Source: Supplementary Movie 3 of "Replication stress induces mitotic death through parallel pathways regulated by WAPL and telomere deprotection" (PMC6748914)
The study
The authors treat cultured human cells with drugs that slow or block DNA replication, follow them by long live imaging, and ask how the cells respond and what happens to them in mitosis.

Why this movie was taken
To look at chromosomes directly in drug-treated mitotic cells. The cells are HT1080 6TG, a p53-mutant derivative of a human fibrosarcoma line, expressing H2B-mCherry (red, marks chromatin), in 1 µM aphidicolin, an inhibitor of family B DNA polymerases. It is a single panel: spinning disk confocal red fluorescence overlaid on differential interference contrast (grey, cell shape). No untreated control is shown. The printed clock is in minutes, 0 to 132, about 3 min per frame over 45 frames; zero is the start of the clip, and the time since drug addition is not given. Scale bar 20 µm. Two rounded cells are labelled "Type 1" and "Type 2", the authors' categories based on chromosome behaviour; other cells are unlabelled.

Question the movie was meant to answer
How do the chromosomes and the cell body behave over time in the two labelled cells, what becomes of each cell, and do the two differ?

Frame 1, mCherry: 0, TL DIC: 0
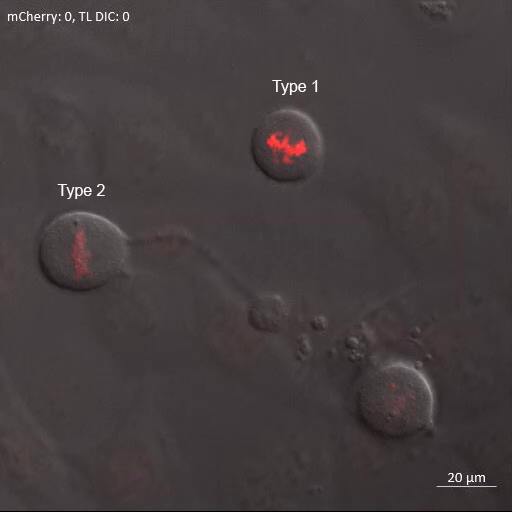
These are human fibrosarcoma cells in mitosis, with H2B-mCherry marking their chromatin. Normally a cell copies its genome completely, rounds up as its cortex stiffens, and lets spindle microtubules capture paired sister kinetochores. Cohesin holds the sisters together against the pull, so the chromosomes align at the equator. Once all are attached, the spindle checkpoint is satisfied, and the anaphase-promoting complex triggers cohesin cleavage and mitotic exit. Aphidicolin blocks the replicative polymerases alpha, delta and epsilon, so cells that still enter mitosis may carry incompletely copied DNA, and mutant p53 probably weakens the restraints on such cells. The movie asks whether their chromosomes can align and separate, and whether the cells divide, stay arrested or die.

Both labelled cells have already rounded and condensed their chromatin, and neither shows separated chromatid masses or a furrow. The Type 1 cell holds an irregular, jagged mass near its centre with parts projecting off it, suggesting incomplete or disturbed alignment. The Type 2 cell has a narrow band resembling an edge-on metaphase plate, and a thin process still extends from its body. A third rounded cell has only faint, scattered chromatin in this optical section. Surrounding flat cells have dim interphase nuclei. How long any cell has been in mitosis is unknown, and differences in H2B brightness may reflect expression or focus.

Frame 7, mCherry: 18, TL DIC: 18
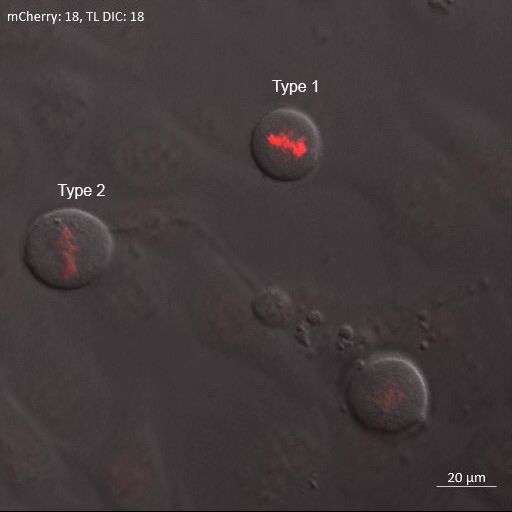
Both labelled cells stay in mitosis for these 18 minutes without separating their chromatids or starting a furrow, so the anaphase programme shows no sign of having fired. In the Type 1 cell the chromosomes keep shifting. Its mass narrows from a jagged clump into a tilted, uneven band, and the clumps projecting from it change from one time point to the next, with fainter chromatin still lying on both sides. Microtubules are probably still pulling and pushing chromosomes that are not all stably bi-oriented, which would keep the spindle checkpoint active. Motion through the thin optical section could explain part of the change.

The Type 2 cell keeps its plate-like band, with small tilts and a slightly more ragged outline by the end, so its chromosomes are held near the equator without dividing. Its body shifts several micrometres while the thin process stays attached. The third rounded cell also remains undivided. Whether either labelled arrest is prolonged cannot be judged yet.

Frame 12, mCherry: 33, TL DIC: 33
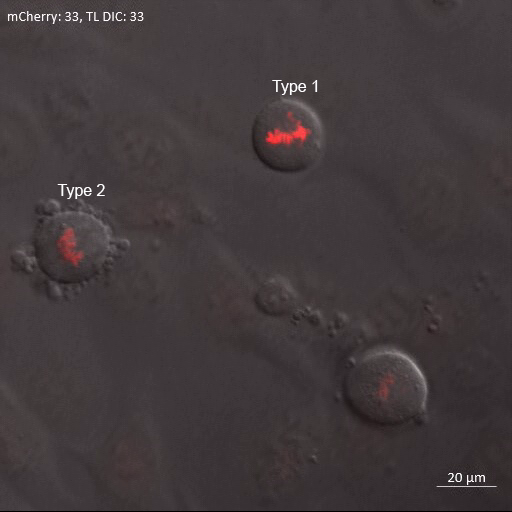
The Type 2 cell appears to begin dying in mitosis, without first separating its chromatids. Its plate holds until 27 minutes, then thickens and bends by 30 as the cell margin roughens slightly. By 33 minutes blebs cover the whole margin, the body has shrunk, the chromatin is a shorter, denser clump, and the thin process no longer visibly joins the body. Blebs form where actomyosin pressure pushes membrane off the cortex. In apoptotic cells, caspases cleave ROCK1 and drive such contraction (PMC8087448), so this is probably apoptosis, though no caspase marker is present. Blebs can also accompany mitotic exit, but here they are not confined to poles and no furrow forms.

The Type 1 cell remains undivided and smooth-edged. Its band rotates, and by 33 minutes a chromatin strand reaches from one end toward the cortex, supporting the idea that some chromosomes are unstably attached. The third cell's dim chromatin gathers by 21 minutes into a short band, about 8 µm long and twice as long as wide, and keeps it to 33. It has probably formed at least a partial metaphase plate, only part of which lies in the optical section.

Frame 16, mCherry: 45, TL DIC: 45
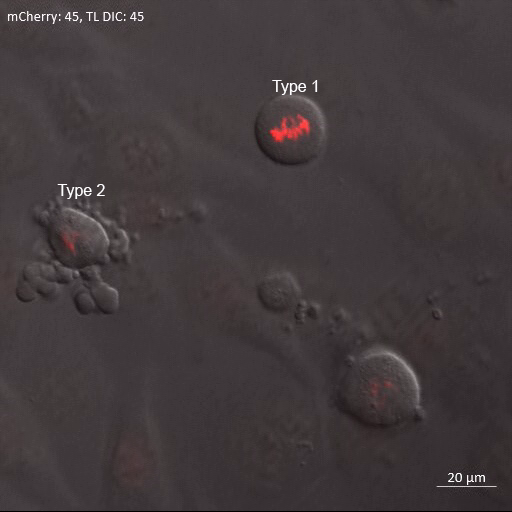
The Type 2 cell is now breaking up, which strengthens the reading of apoptosis during mitosis and makes mitotic exit unlikely. Its small blebs give way to large lobes by 36 to 39 minutes, and by 45 the central body is much smaller, with lobes clustered outside it. Continued actomyosin contraction is probably forcing cytoplasm into membrane that has come off the cortex. The plate collapses into a smooth oval clump by 39 minutes, then appears as a bent band and finally a faint wedge. Chromosomes have probably lost their spindle organisation, although the dimming may only mean that chromatin has left the optical section. No paired chromatid masses form, and the lobes carry no obvious H2B.

The Type 1 cell stays round and smooth. Its strand gives way to changing loops and prongs on one side of the band, so chromosomes are still moving without anaphase. The third cell also remains undivided, but its short band broadens into a compact clump by 39 minutes and opens by 45 into two or three dim, separate clumps. Its plate is probably coming apart, although rotation through the section could look similar.

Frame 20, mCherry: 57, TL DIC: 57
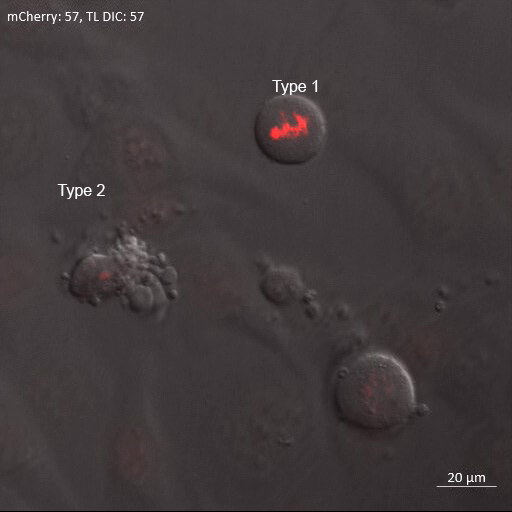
The Type 2 cell moves further into apoptotic breakdown, and its chromosomes no longer form one mass. The wedge of H2B gives way by 48 to 51 minutes to a few small, dim, separate spots in the remaining body, and by 57 only one compact spot is obvious. In apoptosis, caspase-activated nuclease cuts DNA and chromatin collapses into dense fragments, which probably explains the spots, though chromosomes scattered through the thin optical section could look similar. The spots are too small and irregular to be two sister sets. The lobes keep rearranging and gather along one side of the body, so its contractile machinery is probably still active.

The Type 1 cell stays smooth and round, now undivided for at least 57 minutes. In many unperturbed human lines, alignment to anaphase takes well under an hour, so a delay is likely. Its band keeps changing prongs, and a faint piece lies off it at 57 minutes, consistent with continued unstable attachment. The third cell is still undivided.

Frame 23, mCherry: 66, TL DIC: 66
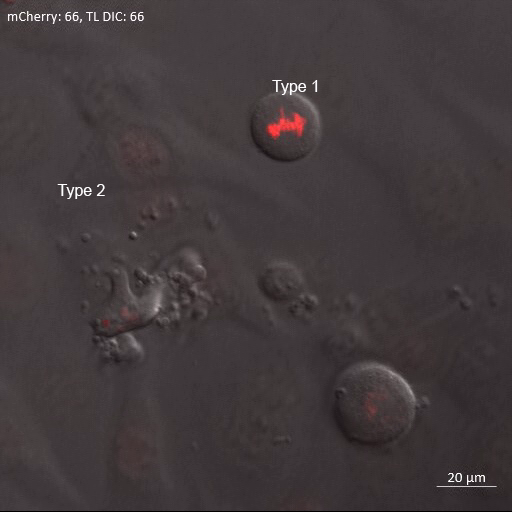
The dying Type 2 cell now loses its rounded mitotic shape. Its remaining body is still rounded at 57 minutes, turns angular by 63, and by 66 is a concave, stretched remnant with a horn-like projection and clusters of lobes at more than one edge. The cortex has probably stopped holding an even tension as its actomyosin network is taken apart, leaving the shape to remaining adhesions and local contraction. Respreading after mitotic exit seems less likely, because the lobes persist and no smooth, flat daughter forms. The H2B signal, a single spot at 57 minutes, reappears as two or three dim, uneven patches along one edge, so chromatin had partly left the optical section earlier and was not all lost.

The Type 1 cell stays round and undivided at 66 minutes. Its band now bears prongs on both sides and a thin strand toward the cortex, still joined as one mass, which favours unstable alignment over anaphase. The third cell also remains undivided.

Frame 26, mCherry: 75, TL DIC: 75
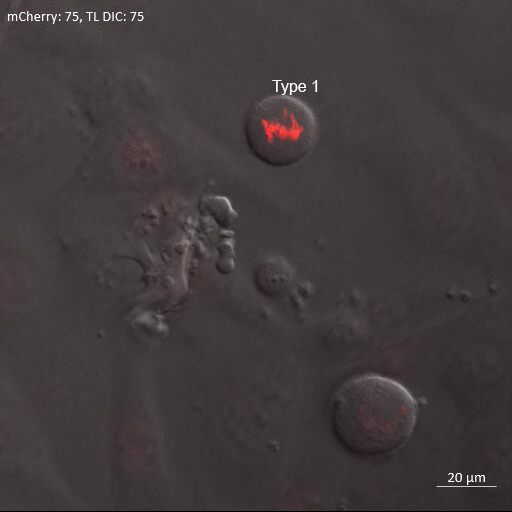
The Type 2 cell passes from a shrunken body to a fragmenting remnant, as expected late in apoptosis. Its concave remnant narrows to a thin ridge, with a chain of rounded lobes along one side and further clusters at its ends. These are probably apoptotic bodies pinching off, although some may still be joined by thin membrane. Their H2B fades from distinct patches at 66 minutes to a faint haze by 75. Chromatin may be degraded, dispersed or simply out of the section, and the haze overlaps a dim neighbouring nucleus.

The Type 1 cell is still round and without a furrow, and its chromosomes look less orderly. By 75 minutes its band is notched and ragged, with arms projecting to both sides and a faint piece lying off it. Unstable attachment still fits. After such a long delay, spindle pulling may also be separating some sisters prematurely (cohesion fatigue), but individual chromatids cannot be resolved. The third cell remains undivided with scattered chromatin.

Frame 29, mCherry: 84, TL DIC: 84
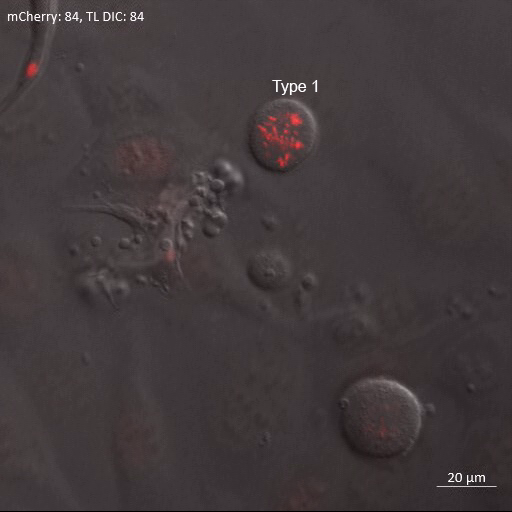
The Type 1 cell loses its metaphase-like arrangement within about 9 minutes, a sharp change after at least 75 minutes of unstable alignment. By 78 minutes its prongs have lengthened and a piece lies off the band. By 81 separate clusters sit on both sides of a remaining central band, and by 84 that band has itself broken into small pieces. Cohesion fatigue is now more likely: in other human cells held in metaphase, some sisters part before others and the plate scatters piecemeal under spindle pulling (PMC3149067, PMC3492190). Incompletely replicated chromosomes may also be breaking or lack a sister. A defective anaphase remains possible, but the cell forms no two coherent masses and no furrow, and its margin stays smooth, without blebs.

The Type 2 lobes keep scattering around a ridge with thin spread processes, and a compact H2B spot lies in that ridge at 84 minutes. The spot may be condensed apoptotic chromatin. It may instead be the nucleus of a small living cell moving through the debris, because a spindle-shaped cell with a similarly compact, bright nucleus has entered the edge of the field. The third cell remains undivided.

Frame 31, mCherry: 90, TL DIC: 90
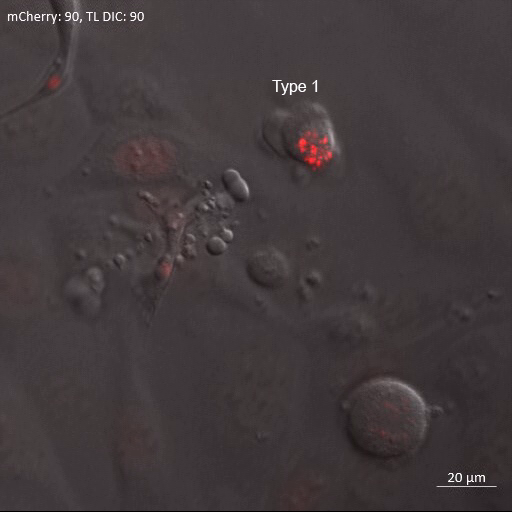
The Type 1 cell now appears to begin dying in mitosis too, but only after its chromosomes have scattered, whereas the Type 2 cell began blebbing with its plate still largely together. At 87 minutes its margin is smooth and slightly oval, and short rod-like chromosomes lie scattered with no plate and no two sister masses. By 90 a large lobe bulges from one side, smaller ones appear elsewhere, and the main body has shrunk. Actomyosin contraction is probably forcing cytoplasm into detached membrane, as in early apoptosis. The chromosomes become rounder clumps crowded on the side away from the large lobe, perhaps because spindle support fails and the contracting body squeezes them together. Asymmetric blebbing during mitotic exit remains possible, but no furrow or nucleus is forming.

The Type 2 lobes round up, while the ridge among them narrows and keeps its compact H2B spot, which could be condensed apoptotic chromatin or the small nucleus of an elongated neighbouring cell. The third cell stays round and undivided.

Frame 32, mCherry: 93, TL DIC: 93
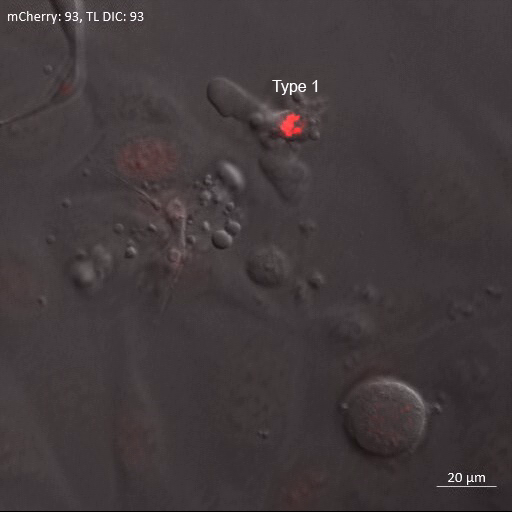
The Type 1 cell goes from first blebs to violent collapse within about 3 minutes, which makes apoptosis much more likely than asymmetric mitotic exit. A smooth lobe now extends roughly 20 µm from one side and another large lobe lies on a different side, while small blebs crowd a shrunken, ragged core. Strong actomyosin contraction is probably squeezing cytoplasm into membrane stripped from its cortex, as in the Type 2 cell but more abruptly. Neither large lobe carries obvious H2B.

The separate chromosome clumps have merged into one dense, notched mass in the core. Collapse of the core and apoptotic chromatin compaction probably drive this together. Chromosomes also cluster during normal mitotic exit, but here no furrow, second chromatin mass or intact cell body accompanies it.

The Type 2 remnant's bodies keep rounding and moving apart, and its compact H2B spot is no longer distinct, possibly because it left the section. The third cell remains round and undivided.

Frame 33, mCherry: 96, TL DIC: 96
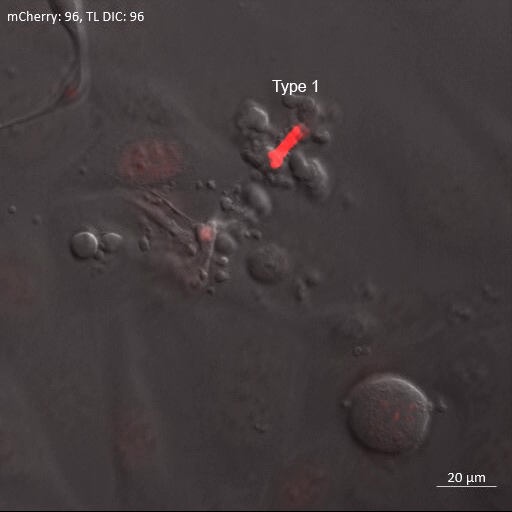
The Type 1 cell is still actively contracting, which fits apoptosis better than passive lysis. The roughly 20 µm lobe present at 93 minutes is gone, and clusters of shorter, knobbly lobes now surround the core on several sides. Actomyosin has probably reassembled under the bleb membrane and pulled it back while pressure drove new blebs out elsewhere, though the long lobe could also have broken up or left the section.

Its notched chromatin mass becomes a smooth, dense rod about 17 µm long with a knob at one end. Contraction of the core probably squeezes compacted, fused chromatin into this shape, or a flattened mass has turned edge-on. A re-formed metaphase plate is unlikely, because the rounded cell body that would hold a spindle is gone.

A compact H2B spot is again distinct in the ridge beside the Type 2 debris, but about 18 µm from its place at 90 minutes, with thin processes trailing behind. Such travel in 6 minutes suggests that the spot is being carried, either in a remnant pulled along by neighbours or in a separate moving cell. The third cell remains undivided.

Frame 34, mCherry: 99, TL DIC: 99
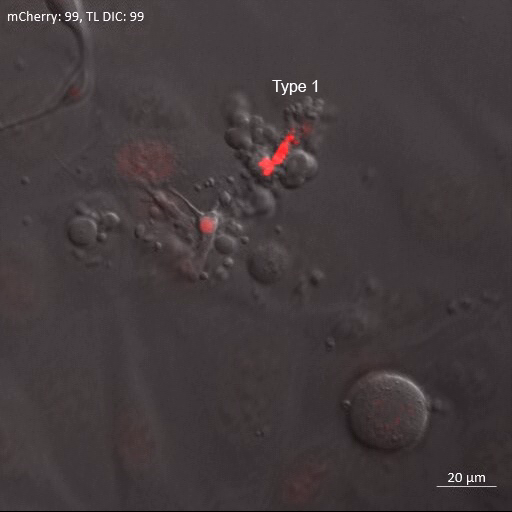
The Type 1 cell's contracting core is deforming its chromatin unevenly while its blebs round up. The smooth rod of 96 minutes is now pinched near its knobbed end, and its other end frays into small pieces, with a dimmer H2B patch lying beyond it. A dim patch already capped that end at 96 minutes and the overall H2B signal barely changes, so chromatin lying partly out of the optical section may explain the apparent gap better than true breakage. Squeezing by the core probably pulls the compacted mass into this shape, and nuclease cutting of its DNA is possible but not needed. The unequal pieces and missing cell body make a late anaphase unlikely.

The knobbly lobes become smoother spheres on both sides of the core, and a cluster of small beads forms near the frayed end. Pressure inside membrane with little cortical support would favour these shapes.

The compact H2B spot in the ridge beside the Type 2 debris is brighter and rounder, probably through better focus, and could be condensed apoptotic chromatin or a small nucleus. The third cell remains round and undivided.

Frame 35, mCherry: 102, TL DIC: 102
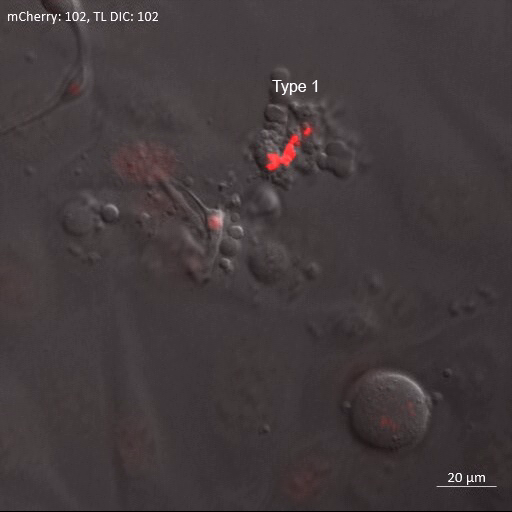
The Type 1 cell keeps contracting and its chromatin is bent into unequal clumps. The rod has kinked into a chain of three or so joined clumps, and the dim H2B patch beyond its frayed end is now a bright piece set apart by a narrow gap, so it was probably condensed chromatin lying partly out of the section at 99 minutes. Squeezing by the core probably bends and pulls the mass at weak points. The small piece may have broken off, perhaps helped by nuclease cutting, or may still be joined outside the section. Either way, one small piece is not a sister set.

Its lobes have rearranged again: fine, granular blebs crowd the core, others stack in a column to one side, and large smooth lobes now sit farther out on the other. Many are therefore still active blebs and not yet separated apoptotic bodies.

The ridge beside the Type 2 debris keeps its compact spot and thin processes. The third cell stays round and undivided, with a few chromosome clumps now clearer, through movement or focus.

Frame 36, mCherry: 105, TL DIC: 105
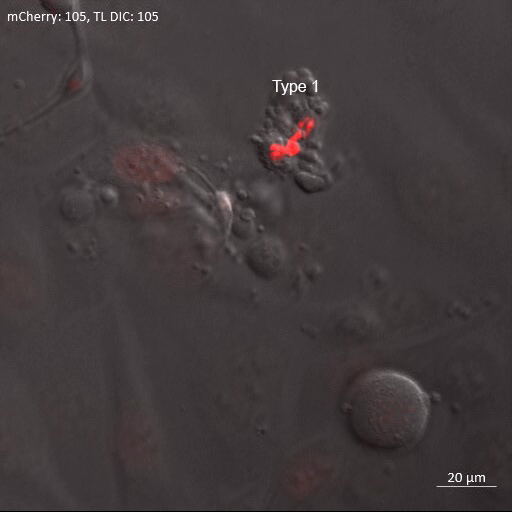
The Type 1 cell's chromatin stays largely joined while its contracting core keeps deforming it. The piece that lay apart at 102 minutes now connects to the chain of clumps through a narrow neck, ending in a small loop or fork with a dimmer centre. A link probably lay outside the optical section earlier, although separate pieces could also have been pushed back together. Squeezing by the core still best explains the bends and unequal clumps, and nuclease cutting is not needed to account for them.

The large paired lobes and the stacked column have given way to many small blebs around the core, with one elongated smooth lobe on a new side. Such quick replacement suggests that actomyosin is still retracting some blebs and driving out others.

The ridge beside the Type 2 debris has curved and moved about 7 µm toward the Type 1 cell, trailing thin processes, with its H2B spot now faint, probably through focus. The third cell stays round and undivided.

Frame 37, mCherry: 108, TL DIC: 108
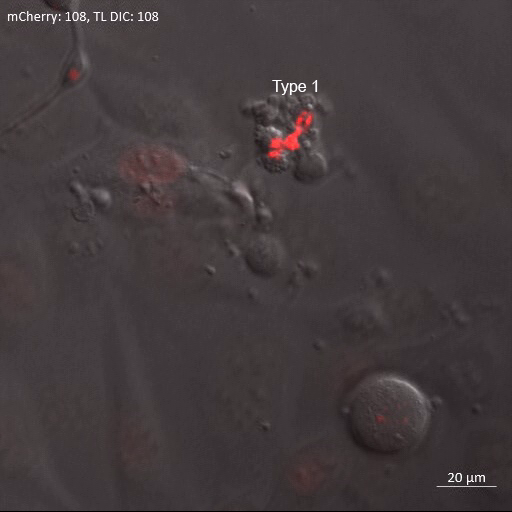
The Type 1 cell's chromatin has nearly stopped changing shape, while its surface is still being remodelled. The chain of joined clumps keeps its neck and end loop from 105 to 108 minutes, which supports the view that it is one connected mass. The loop's dim centre also persists, so it is probably a real gap, perhaps a folded arm of compacted chromatin. The clump at the far end is more deeply notched, which could be early splitting or a slight tilt through the optical section.

The elongated smooth lobe swells into a larger, rounder one, and knobbly lobes draw in around the looped end. Fine, granular blebs cover the core beside the notched clump. Local pressure and contraction therefore probably continue, but now bend the chromatin less.

The ridge beside the Type 2 debris looks shorter and less curved, with thin processes behind it and only a faint H2B tint. The third cell stays round and undivided, with only small chromatin spots visible.

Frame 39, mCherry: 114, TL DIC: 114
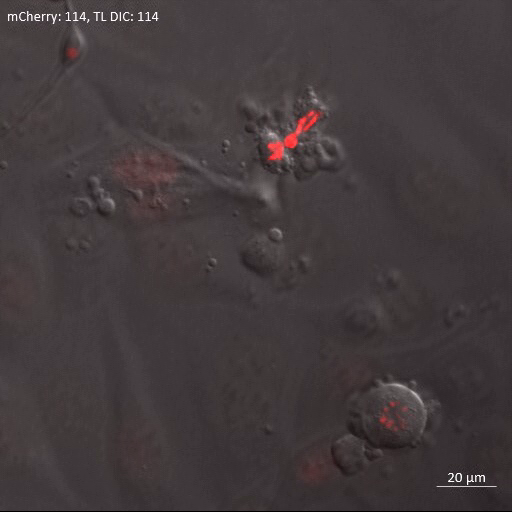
The third, unlabelled cell now appears to begin dying in mitosis too, after at least 108 minutes rounded and undivided. By 111 minutes a large bleb has pushed out from one side, and by 114 several lobes and small blebs ring a body shrunken from about 27 to 22 µm. Its chromosomes show as many small clumps in a loose cluster, with no plate or sister masses. Shrinkage probably crowds them into the optical section. Like the Type 1 cell, it starts blebbing with its chromosomes scattered, but its short band had opened by about 45 minutes, so it lived for more than an hour afterwards.

The Type 1 cell's chromatin is being drawn out again: the loop opens into two parallel arms and the middle clump rounds into a ball on a narrow neck. Local contraction probably stretches this still-connected mass, while the large smooth lobe gives way to several smaller ones.

The ridge beside the Type 2 debris blurs and moves nearer the Type 1 cell, with a long process behind it that runs past a flat neighbour. Its continued travel makes a separate living cell more plausible than a Type 2 remnant, although neither is proven. Rounded bodies stay where the debris was.

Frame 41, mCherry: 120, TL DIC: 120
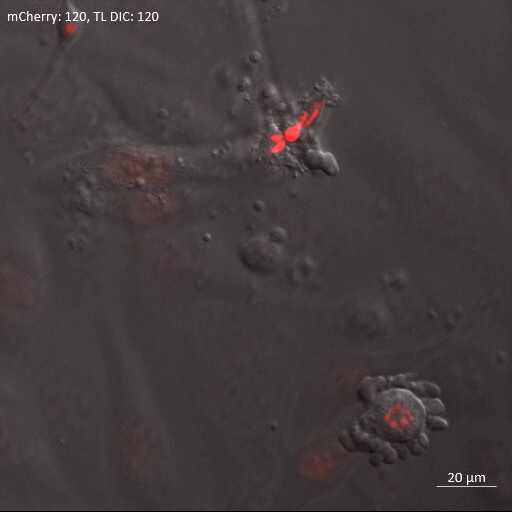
The third cell moves quickly into full apoptotic blebbing, its contraction now acting around the whole cortex. The lobes that were mostly on one side at 114 minutes have spread around much of the margin by 117, and by 120 a near-complete collar of finger-like lobes surrounds a smooth body of about 19 µm. Cytoplasm is probably being pressed into these lobes. Its chromosomes change from many small specks to fewer, brighter clumps in a rough ring, with no sister masses. Apoptotic compaction may be fusing neighbours, although a prometaphase ring seen end-on could look similar.

The Type 1 cell's chromatin stays joined while its core thins to a ragged, granular remnant. The notched clump deepens into two prongs, the ball enlarges and the outer arm dims, perhaps by tilting out of the section. A smooth double lobe replaces the former cluster.

The elongated body I had followed as the ridge now reaches the Type 1 cell's edge as a blurred shape above the focal plane or below it, with a long process stretched behind. Its identity remains open.

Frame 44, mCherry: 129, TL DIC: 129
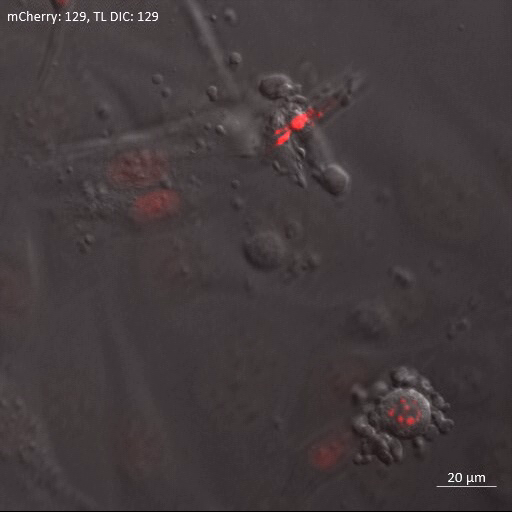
The Type 1 cell is moving from rapid blebbing toward fragmentation. Its smooth double lobe stretches outward by 123 minutes, then rounds into one sphere now about 24 µm from the chromatin ball, up from about 14, still apparently joined by a pale stalk. This is probably an apoptotic body beginning to separate, perhaps as residual adhesions hold the stalk while the core shrinks. The two outer chromatin arms dim and become granular, leaving small pieces and a faint trail, while the ball stays bright and the opposite prongs thin. Unequal compaction with nuclease cutting now looks more plausible, though the arms could also be tilting out of the optical section.

The third cell's finger-like lobes break into smaller, rounder beads around a body now about 16 µm across, consistent with continued contraction. Its ring of clumps holds until 126 minutes, then loosens into scattered, compact spots. No sister masses or furrow form, so apoptosis without anaphase still fits best.

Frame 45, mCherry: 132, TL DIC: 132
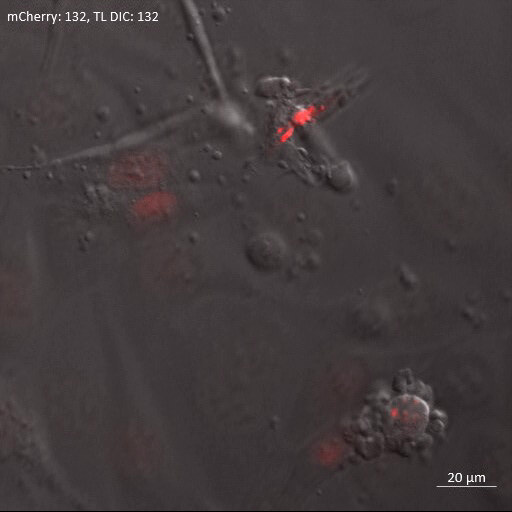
The Type 1 cell ends the clip still fragmenting. Its large sphere stays about 24 µm from the chromatin ball, so separation has paused, and a chain of beads now reaches it, consistent with a persisting tether. The ball loses its round outline and rejoins the outer fragments, so tilt or folding, more than nuclease cutting, may explain their earlier dimming. The third cell's core shrinks to about 14 µm, with one bright H2B spot among dim ones, through compaction or focus.

The elongated body beside the Type 1 cell now shows two long processes meeting at a small cell body without obvious H2B in focus. It has shifted about 30 µm since 105 minutes, so it is probably a living spindle-shaped cell, and the compact H2B spot seen in it earlier need not have been Type 2 chromatin.

Neither labelled cell divided, and both probably died by apoptosis in mitosis. They differed beforehand: Type 2 began blebbing with its plate largely together, whereas Type 1 scattered its chromosomes first, possibly through cohesion fatigue. Without a control or caspase marker, incomplete replication as the cause remains inference.

